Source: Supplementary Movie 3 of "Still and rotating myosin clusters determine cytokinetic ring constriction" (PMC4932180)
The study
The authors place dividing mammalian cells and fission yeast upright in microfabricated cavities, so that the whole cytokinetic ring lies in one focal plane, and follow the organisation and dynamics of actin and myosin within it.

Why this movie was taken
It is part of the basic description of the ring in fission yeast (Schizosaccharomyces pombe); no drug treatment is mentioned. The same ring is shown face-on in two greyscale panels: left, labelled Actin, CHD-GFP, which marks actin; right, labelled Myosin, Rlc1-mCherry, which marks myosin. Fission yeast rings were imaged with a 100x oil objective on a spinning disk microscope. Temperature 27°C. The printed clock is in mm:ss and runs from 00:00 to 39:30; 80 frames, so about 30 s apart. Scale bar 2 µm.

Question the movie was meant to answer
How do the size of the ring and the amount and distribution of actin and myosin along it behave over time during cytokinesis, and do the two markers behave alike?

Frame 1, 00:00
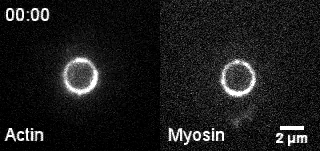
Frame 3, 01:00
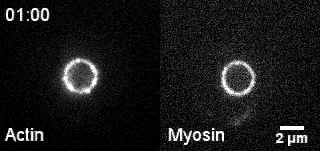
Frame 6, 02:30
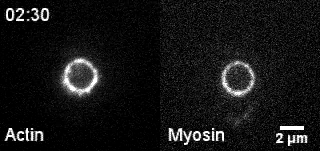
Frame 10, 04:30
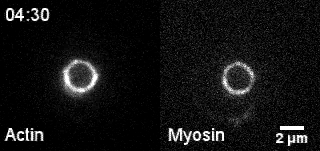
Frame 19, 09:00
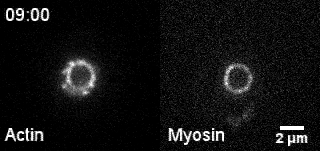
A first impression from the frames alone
The myosin-rich sector appears to travel one way around the ring, about half a turn in 18 min. Seen: the richest myosin arc faces the neighbour at 00:00, lies on the neighbour-facing and adjacent flank at 02:00-04:30, on that flank at 09:00-10:00, beyond it at 12:00-13:30, and on the side away from the neighbour or slightly past it at 18:00. The order is always clockwise as viewed, roughly 10 degrees per minute on average. The notes recorded separate shifts but not a single direction. Inference: a net drift suggests slow rotation of ring material (a biased filament polarity or chirality, or septum synthases moving around the edge), or a travelling zone of assembly, rather than random exchange. At 30 s intervals, faster rotation of small clusters would be missed or aliased, so this may be the slow envelope of faster movement. Alternatives: a precessing tilt of the cell, or chance in one noisy ring.

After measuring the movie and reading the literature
Myosin-rich arc drifts one way, once only
In one dividing fission yeast cell the brightest part of the myosin ring shifted clockwise by about half a turn in 16-18 minutes, but neither of two other long-followed rings showed the same steady travel, so slow wandering of an uneven ring is more likely than true rotation.

What could not be tested comes first. Telling moving myosin from myosin gained and lost in place needs a bleached arc; excluding tilt needs a membrane marker or z-stack. This movie has none, so the cause stays open.

The observation itself holds, in one ring. In a polar kymograph the bright myosin sector moves from the neighbour-facing side, over the left flank, to the far side. Its phase by 3-min block is 113, 130, 163, 177, 235 and 296 degrees, with errors of 10-30 degrees. Fit centre, band width and noise do not produce it, odd and even frames agree, and saturated pixels do not matter. It is not steady: a third of the travel takes the first 12 min, the rest the next 6. After frame 37 the asymmetry nearly vanishes.

One-way rotation of ring material is not supported. After frame 24 the second harmonic stops, the dim sector stays where it is, neighbouring profiles match best at only 5 degrees, and actin stays behind. I infer that the later half is mainly gain and loss in place. Reported myosin clusters live 24 s and run both ways, although partial FRAP recovery leaves room for a slow pool. Tilt fits poorly, because the wide side of the band stays while brightness leaves it, but early on it could contribute.

Chance is hard to exclude. A slowly varying random asymmetry gives a turn this large in 5-38% of runs. Against my reading, a stricter directional index gives 0.3-11%, and profiles 6-9 min apart match much better when shifted. But the case was picked by eye, and the first 12 min alone are ordinary.

Repeats: 0 of 2 long rings, both in Movie 2 at 18 °C, show sustained half-turn travel. One hovers around one side. The other goes clockwise about 70 degrees in 36 min, which partly agrees, then fades and its phase returns past the start. Movies 4 and 8 are too short; in latrunculin A, myosin is nearly still.

The source reports two-way cluster rotation over seconds. Its Fig. 5d also draws a slow one-way line over 400 s after drug wash-out, at similar speed, so slow circumferential motion is not foreign to the paper. What is left as new is one untreated ring's half turn in 18 min. Nine searches found nothing closer.

The most economical account is slow wandering of an uneven ring, about 75% likely. A travelling enrichment remains possible, but one ring of three cannot show it.

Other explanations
1. Slow travelling zone of myosin enrichment (about 14%). For: shifted matches above; actin's first harmonic moves alongside to frame 24 (112 to 189 deg); source Fig. 5d marks a slow one-way line after drug wash-out. Against: no sustained repeat in 2 of 2 rings; actin is near 173-180 in frames 31-37 while myosin is at 296.
2. Bulk rotation of ring material (about 4%). Against: mode 2 and the dim sector do not follow; reported myosin clusters live 24 s and move both ways; with r falling from 1.3 to 0.7 µm (12 px per µm) the drift is about 0.2 µm/min, against 1-2 for clusters. FRAP recovery of about 1 s is partial and the whole ring was bleached, so a slow pool is not excluded. Needed test, bleaching an arc, cannot be run.
3. Precessing tilt or focus (about 6%). Against: the wide side of the band stays at 45-180 deg in nearly all blocks while brightness leaves it (width-brightness correlation +0.67 to +0.81, then -0.38 to -0.60; pooled 0.23, p 0.11); actin and myosin diverge. For: in frames 1-18 the bright side is also the wide side and both channels shift together. Needed test, a membrane marker or z-stack, is absent.
4. Whole-cell turning or drift (about 1%). The neighbour stays put and the ring centre moves about 1 px by frame 37; spinning of this cell alone cannot be seen.
5. Aliasing: 24-s clusters cannot be followed at 30 s. Mode 1 keeps about 0.7-0.9 coherence over 0.5-5 min, so a separate slow component exists, but fast motion beneath it is untested.

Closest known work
PMC4932180 (source; passages, figures and supplement pages opened): same marker and ring. Circumferential myosin movement is reported in both directions over seconds to 2 min, and a slow one-way line over 400 s is drawn in Fig. 5d after latrunculin wash-out. Left as new: only the half-turn, 18-min course of the ring-wide excess in 1 untreated ring.
PMC5584170 (opened by keyword passages): S. japonicus; Rlc1 uneven in contracting rings of cell ghosts, clusters without actin polymerization, mixed polarity suggested to even out myosin II, citing the source. Same: uneven myosin; differs: no circumferential drift in those passages.
PMC5614989, PMC5300900 (abstract openings only, not opened): ring assembly and main motor; nothing on drift in the openings.
Nine searches gave no report of slow directed travel of a myosin sector in a yeast ring; they reach only titles and abstracts of open papers.

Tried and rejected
Centre-fit error, pixel noise (bootstrap, odd/even frames, synthetic static arc) and saturation (capping) rejected as the cause. Rigid rotation rejected after frame 24. Modes 3 and 4 too incoherent to use. The claim that the early shift is unusual by itself was tested and rejected. Movie 4 is thresholded and 2-2.6 min long. Movie 9's fitted myosin centre drifts late, so its last minutes are unreliable. Movie 2's first block in the full-closure ring has no usable phase (amplitude 0.02).

